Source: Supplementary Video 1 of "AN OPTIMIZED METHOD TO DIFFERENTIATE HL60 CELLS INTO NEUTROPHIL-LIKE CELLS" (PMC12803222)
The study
The authors differentiate the human leukaemia line HL60 with DMSO, all-trans retinoic acid (ATRA), or one after the other, and compare the shape and function of the resulting cells.

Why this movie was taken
It compares six differentiation conditions in an under-agarose migration assay. Cells are placed in a well punched in agarose; a nearby well holds 100 nM fMLF, a chemoattractant. Panels, top: DMSO (1.3%, 6 days), ATRA-H (1 µM, 6 days), ATRA-L (250 nM, 6 days). Bottom: A1D4, A2D2, A4D1 (250 nM ATRA for 1, 2 or 4 days, then DMSO for 4, 2 or 1 days, in reduced serum with insulin, transferrin and selenium). Widefield, 10x objective. Purple circles mark Hoechst-stained nuclei; trailing coloured lines are cell tracks (the colour code is not stated for this movie). The wells are not labelled in the frames, so the gradient direction is not marked. The printed clock runs from 0 to 69 min (caption: 60 min); frame interval not stated. Scale bar 200 µm.

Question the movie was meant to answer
How do cells from each differentiation condition migrate in an fMLF gradient, and how do the conditions compare?

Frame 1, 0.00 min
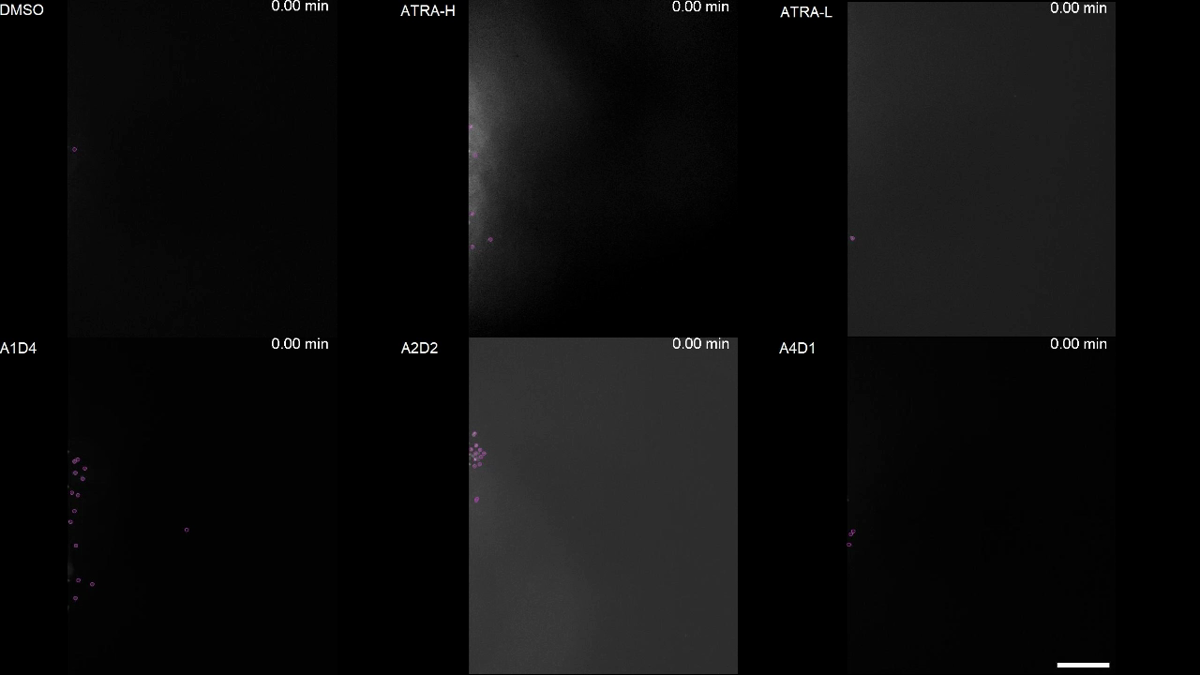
These are HL60 cells, promyelocyte-like leukaemia cells that DMSO or ATRA pushes toward a neutrophil-like state. As they mature they gain the formyl peptide receptor FPR1 and the machinery for amoeboid crawling. FPR1 comes late, and in a closely related line many cells still had little of it after six days (PMC6090850), so each panel may mix responsive and unresponsive cells. In neutrophils, fMLF binding to this receptor activates Gi; the released Gβγ drives PI3K and Rac, so branched actin pushes out a front while RhoA and myosin II contract the rear. A cell compares receptor occupancy across its body and steers up the gradient. Here the cells must also squeeze under agarose, so the assay tests sensing, polarity and force generation together.

At time zero few cells have entered the gap. Nearly all the marked nuclei sit along one side of each field, probably the side nearest the cell well, and none yet has a track. A1D4 has the most, spread along that side, plus one isolated mark about 450 µm farther in, which a single time point cannot show to be a migrant; A2D2 has a tight cluster, ATRA-H and A4D1 a handful, and DMSO and ATRA-L one each. These unequal starts could reflect earlier migration, loading or field placement, so they do not yet rank the conditions. Only nuclei are marked, so front-rear polarity cannot be judged.

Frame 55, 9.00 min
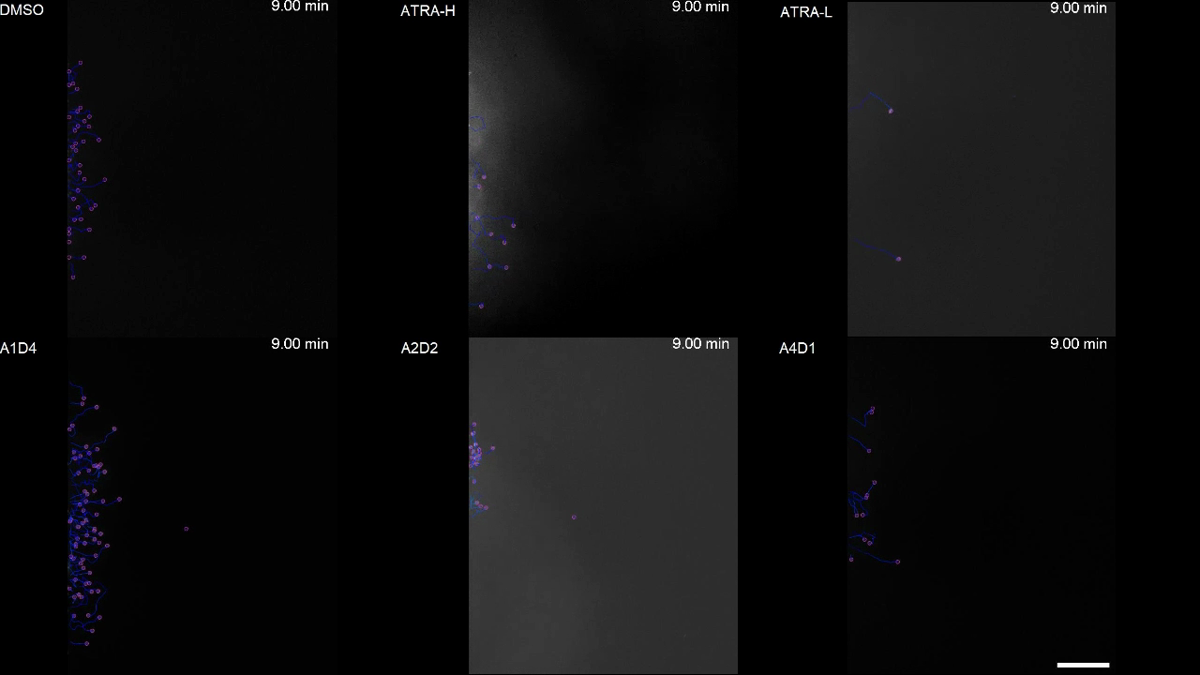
Cells in most conditions are now crawling under the agarose into the gap, but recruitment and individual motility do not rank the conditions alike. DMSO cells go from one to several dozen, most entering after about 4.5 min, while A1D4 cells enter steadily and form the densest front, with leaders roughly 200 µm in. ATRA-L has only two cells, yet each advances about 20 µm/min, within the range known for neutrophil-like cells. Low-dose ATRA therefore yields at least some fully motile cells; few may be competent, or few may have been near this field. ATRA-H and A4D1 send in modest numbers, some A4D1 cells turning en route.

The A2D2 cluster barely spreads, perhaps because its cells are adherent, confined or poorly polarized. Inward movement fits FPR1-guided chemotaxis, but dispersal from a crowded well would look similar.

The distant A1D4 object has not moved, so it is probably a stationary cell or false detection, not an early migrant.

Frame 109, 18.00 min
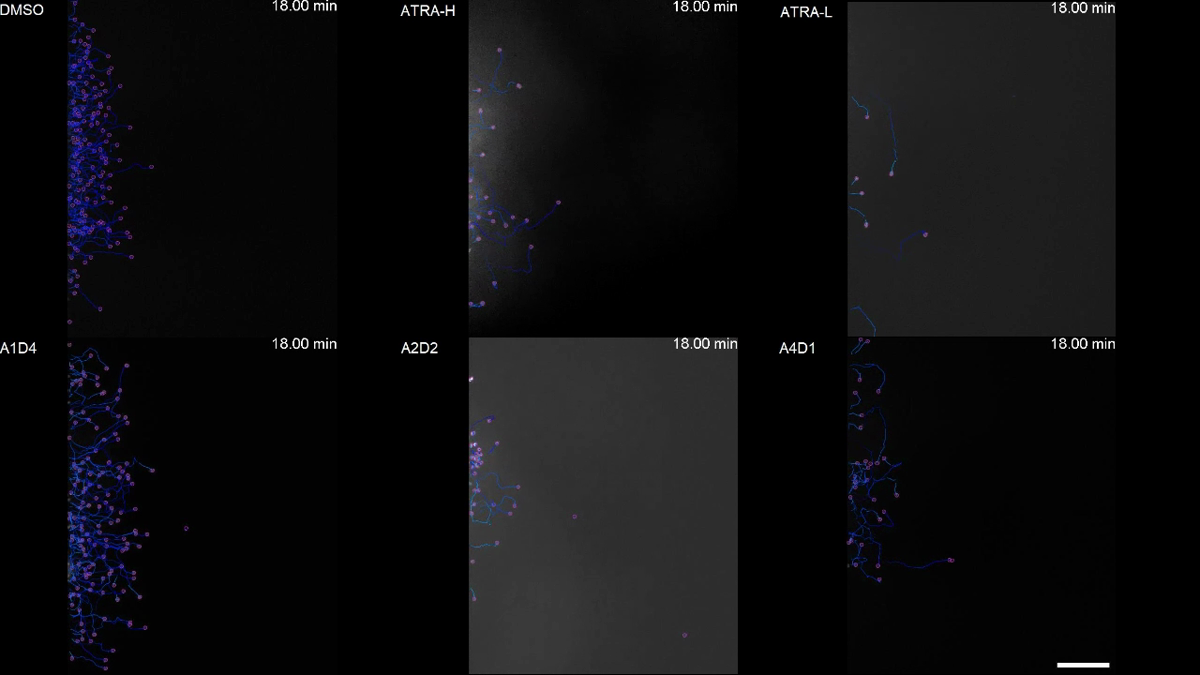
Differentiated cells keep pouring under the agarose, and recruitment, speed and direction are coming apart. DMSO entry accelerates until its crowd rivals or exceeds A1D4's, though most of its front lies about 240 µm in, slightly behind A1D4 leaders at roughly 320 µm. Many more DMSO cells are therefore competent to squeeze in, or more were loaded nearby.

The fastest individuals are similar: leaders in DMSO, ATRA-H and A4D1 each average about 20 µm/min, so actomyosin propulsion seems intact even where few cells enter. Steering varies more. One of the two early ATRA-L cells turned and travelled about 240 µm sideways, while later entrants and several A4D1 cells curve along the edge. Their polarity engine runs, but probably with weak guidance, from poor FPR1 signalling or a shallow local gradient.

Several A2D2 cells now reach nearly 200 µm in while the cluster stays put, so poor polarization cannot describe the whole condition.

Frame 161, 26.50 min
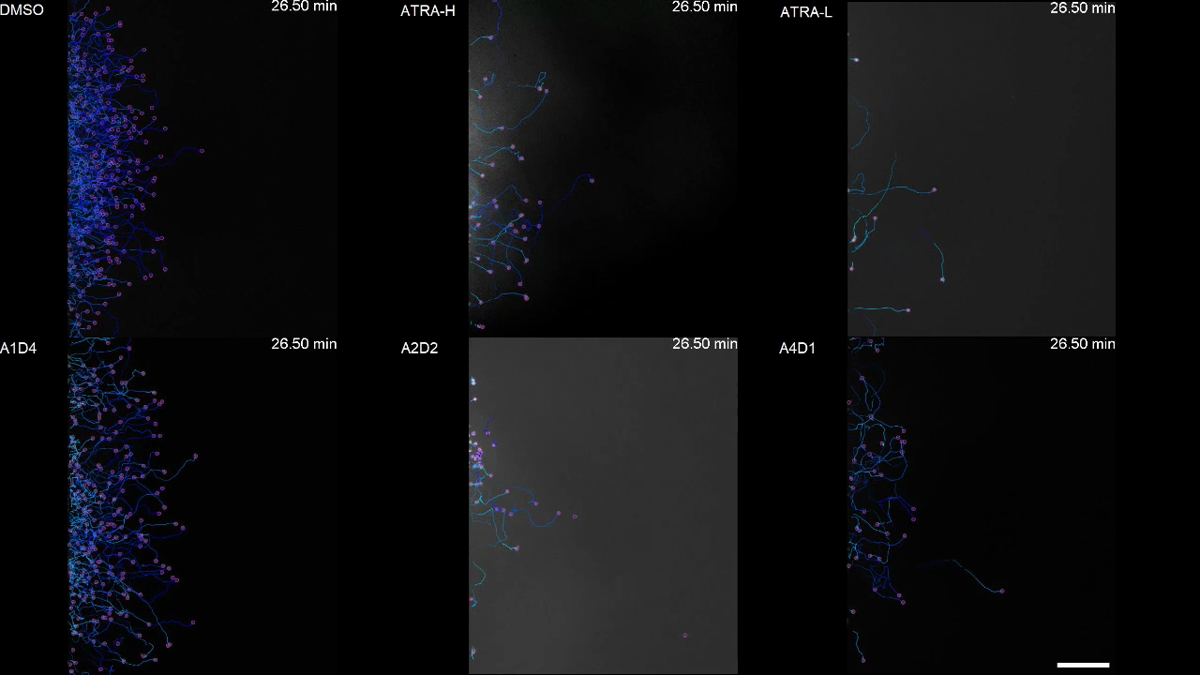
DMSO and A1D4 cells keep invading as broad fronts, while the sparser conditions increasingly separate crawling ability from sustained direction. The DMSO front advances about 130 µm in 8.5 min as more cells enter behind it, and its leader gains nearly 200 µm, now slightly passing the A1D4 leader. Persistent outward paths suggest a stable Rac-driven front and myosin II-driven rear, biased by fMLF. In these crowds, however, collisions and depletion of space behind could also bias cells outward. One ATRA-H cell, well ahead of its few neighbours, almost keeps pace at about 485 µm, so a crowd is not required for such a run.

A4D1 shows the split most clearly: one cell averages about 27 µm/min and reaches roughly 600 µm, while most others loop within about 250 µm of the entry edge. ATRA-L cells range from nearly straight runs to sharp turns, and its earlier leader veers sideways and then nearly stalls. Probably their receptor signalling orients polarity unevenly.

A2D2 leaders reach about 340 µm despite the persistent cluster; its two remote, unmoving marks should not count as migrants.

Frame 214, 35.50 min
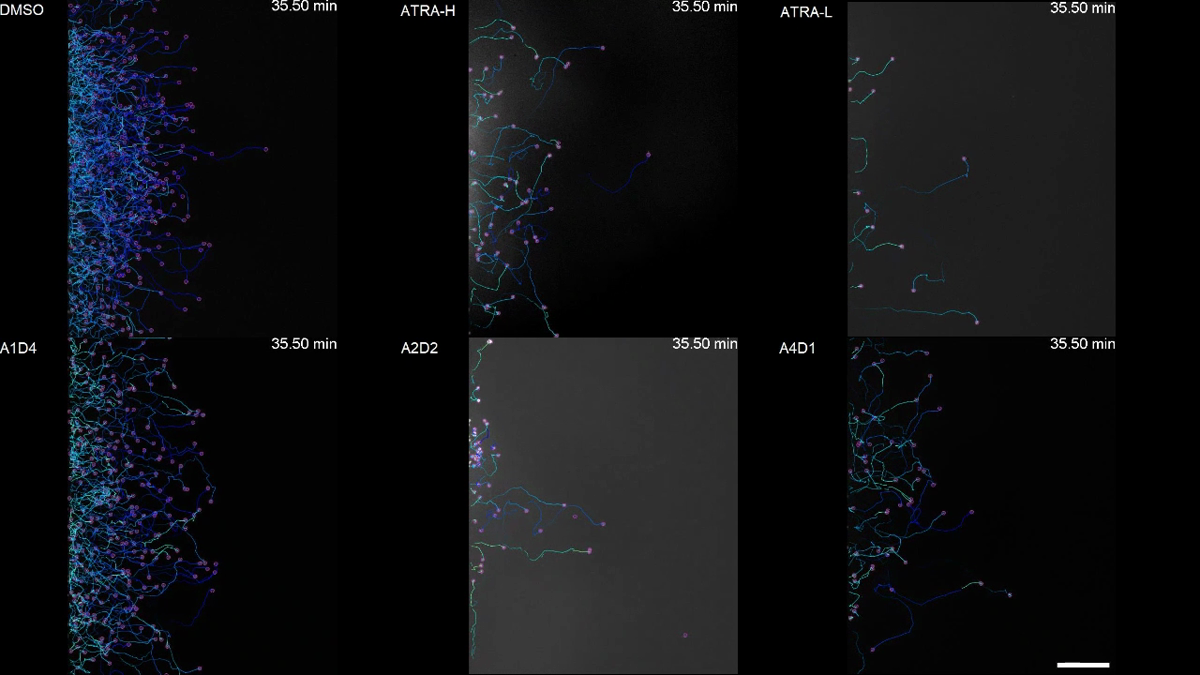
Migration is becoming intermittent in some cells, as sustained runs give way to pauses, turns or reversals. The leading A4D1 cell, fast earlier, gains only about 30 µm and is nearly still after about 30 min. An ATRA-L cell runs until about 31 min and stalls, and another doubles back toward the entry edge. Probably the Rac-driven front collapses or reorients, through receptor desensitization, a shallow local gradient or unstable polarity; nuclear tracks cannot separate these.

The DMSO leader instead runs steadily at about 27 µm/min to roughly 770 µm, with the front of the crowd behind it about 150 µm farther in. Two ATRA-H cells match it: one gains about 220 µm to reach 705 µm, and a second averages about 30 µm/min to about 525 µm. These cells have little company, so they need no pushing from neighbours, which makes guided or intrinsic persistence more likely. A1D4 leaders gain only about 85 µm as several curve sideways.

Competent minorities persist elsewhere: one ATRA-L and one A2D2 cell each run nearly straight at about 30 µm/min, while the A2D2 cluster stays put. More A4D1 cells now pass 300 µm, so their early looping delayed rather than prevented advance.

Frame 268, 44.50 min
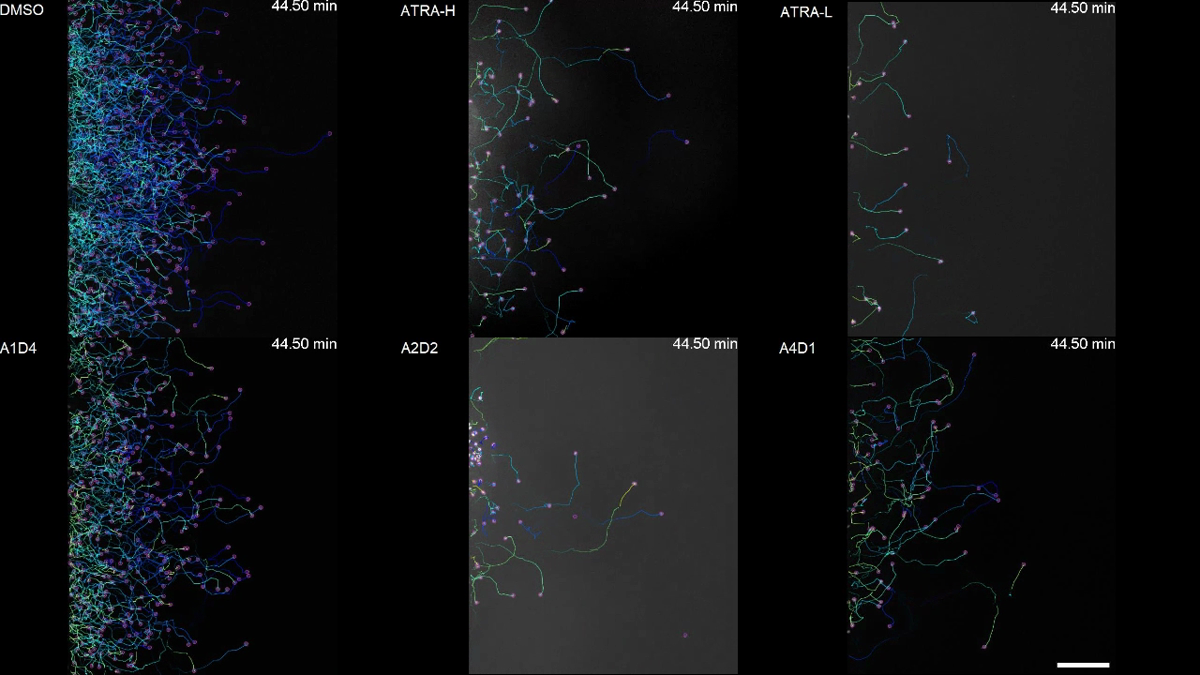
Stalled and slowed cells are regaining motility, so the earlier pauses look more like reversible loss or reorientation of polarity than failed propulsion. A1D4 leaders gain about 175 µm, reaching roughly 750 µm, level with all but one DMSO cell. The paused A4D1 leader stays put for about ten minutes, until about 41 min, then moves off mostly sideways at full speed. A follower that came within about 70 µm of it had already turned away, from about 38.5 min, and runs sideways and then back. The two stay apart throughout, so each seems to have re-polarized separately.

The lone DMSO leader still averages about 28 µm/min and nears 1 mm, close to the field limit, while the crowd behind it thins into many outward-running cells. Two isolated ATRA-H cells reach about 855 and 785 µm, behind only that leader. With open space and persistent headings, these runs fit guidance better than pushing.

ATRA-L again separates motor from compass: its early leader keeps moving sideways and leaves the field, its straight runner nearly stalls, and the cell that stalled earlier resumes only to swing sideways and back; yet new cells enter. A2D2 leaders crawl at 25–35 µm/min while the cluster stays.

Three A4D1 cells converge near 570 µm, perhaps through followed paths or LTB4 relay, known in neutrophils (PMC8262914) but not tested here.

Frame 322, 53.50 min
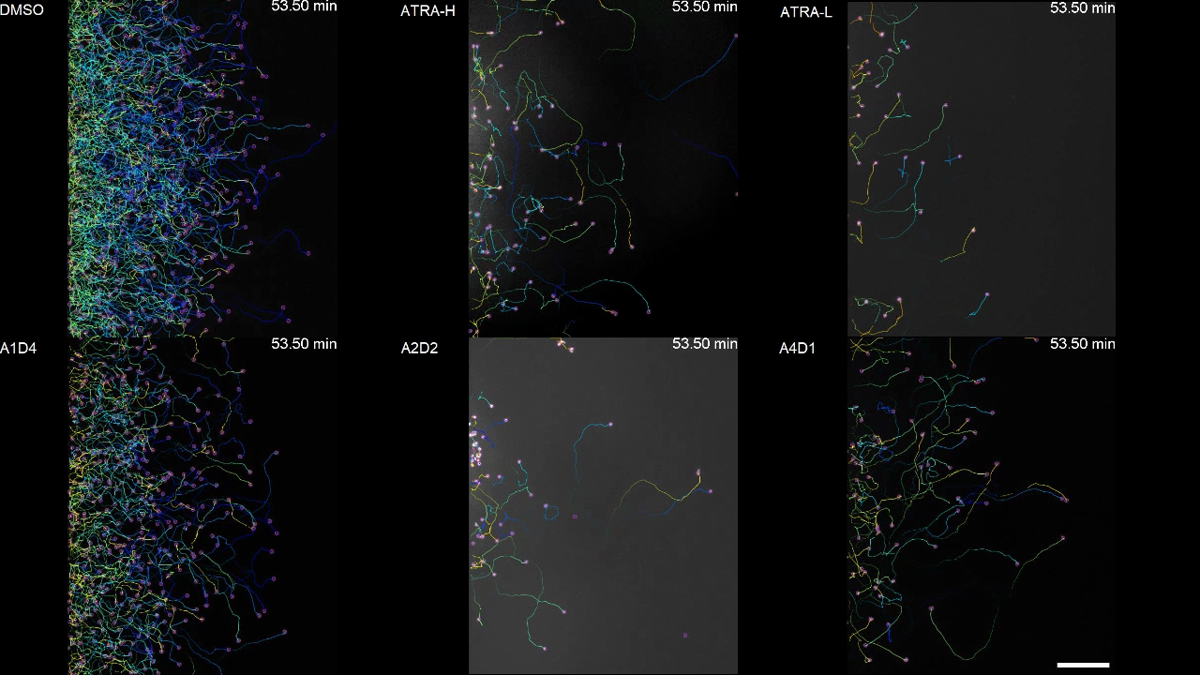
Leading cells in most conditions now sustain long, fast runs, while slower neighbours turn, so heading differs more than peak speed. The lone DMSO leader leaves the field soon after 46 min; a second reaches about 1 mm at about 28 µm/min. Two ATRA-H cells run at about 35–40 µm/min to the far limit, among the fastest in any condition, so high-dose ATRA can build a strong motor even though most of its cells remain within about 300 µm of the entry edge and others curve at 400–700 µm.

In A4D1, the three cells that converged near 570 µm split: two travel within about 25 µm of each other for some nine minutes, to about 850 µm, consistent with shared guidance, path following or LTB4 relay but proving none; the third drifts back. The formerly paused leader also runs to about 845 µm and stops again. The follower that had turned away from it reverses about 200 µm toward the entry edge without losing speed. Its actomyosin motor therefore stays active while polarity reorients.

A2D2's two leaders reach 900–950 µm as its cluster stays put, probably reflecting mixed competence. A1D4 leaders gain only about 90 µm, several moving sideways. ATRA-L gains more entrants, but none passes about 550 µm.

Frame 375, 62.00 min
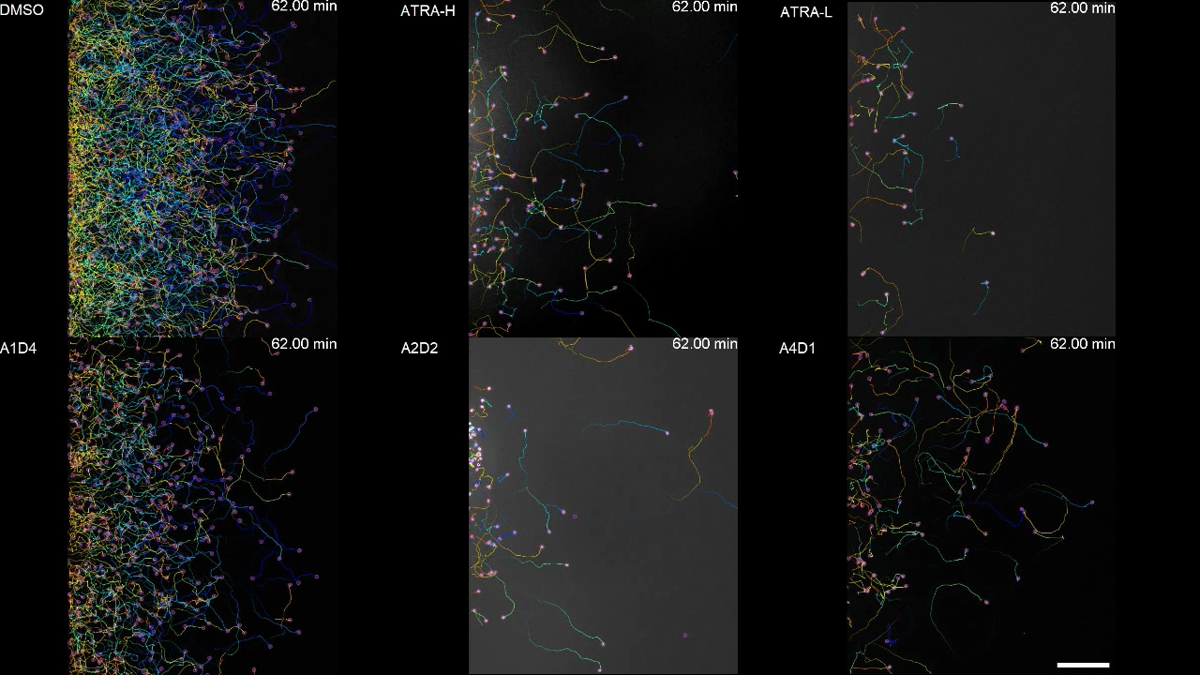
Sustained propulsion now coexists with more turning deep in the gap, so guidance, rather than crawling itself, seems to be what varies. DMSO's crowd advances roughly 50–100 µm as its leaders exit, but from about 54.5 min one cell comes in from the far side and runs back toward the crowd at about 30 µm/min, as fast as outward cells; whether it left this field earlier cannot be told. Its motor is intact with its heading reversed, probably through receptor desensitization, a flattened gradient or signals from neighbours. At the ATRA-H far limit a cell, probably the former leader, lingers from about 53.5 min and starts back at about 61 min. A1D4 leaders regain ground, reaching about 975 µm.

In A4D1, the cell that had reversed turns outward again. The side-by-side pair parts: one continues outward while the other curves round and back. The twice-paused leader stays still until about 57 min, then also heads back, and these two returning cells meet a third near 700 µm at about 61 min. LTB4 relay or path following stays plausible but unproven.

A2D2 is gaining runners: three cells advance at about 25–30 µm/min, while one leader exits, the other veers sideways, and the cluster stays. ATRA-L cells remain mostly within about 250 µm; their farther cells barely advance, suggesting weak outward guidance beyond low recruitment.

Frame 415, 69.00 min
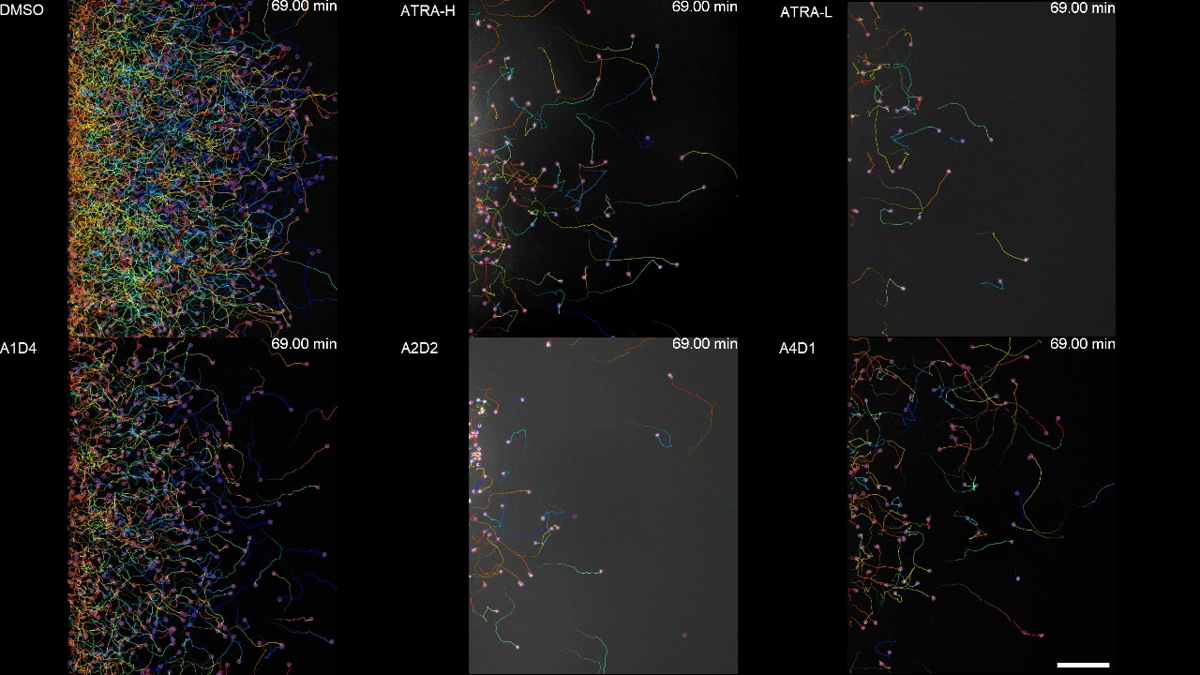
The system ends with cells crawling in every condition but holding their heading unequally. DMSO's front moves roughly 50 µm farther in, an underestimate because cells now leave at the far limit, and A1D4 leaders reach about 1 mm. Typical A1D4 cells are now slower than the rest, near 15 µm/min against about 20–27, and have lost much of their earlier outward bias.

Reversals deep in the gap are no longer rare. The ATRA-H cell that lingered at the far limit runs about 220 µm back at about 31 µm/min while another passes it outward at a similar speed. A2D2's veered leader heads back at about 30 µm/min, and a runner turns round. Opposite headings in neighbouring cells suggest a weak or flattened gradient, receptor desensitization or relayed signals; a strong fMLF cue pointing one way seems unlikely there.

A4D1 is similar: the cell that had reversed and turned outward again runs to about 750 µm at about 35 µm/min, while others loop or turn sideways. Two farther ATRA-L cells resume at 25–30 µm/min, one nearing 700 µm, so their stalls were reversible: the motor works, but the heading is loosely set.

Recruitment thus separates conditions most clearly. Outward heading also differs, strongest in DMSO and weak in ATRA-L and A4D1, but loading, single fields and escaping leaders prevent a firm ranking.

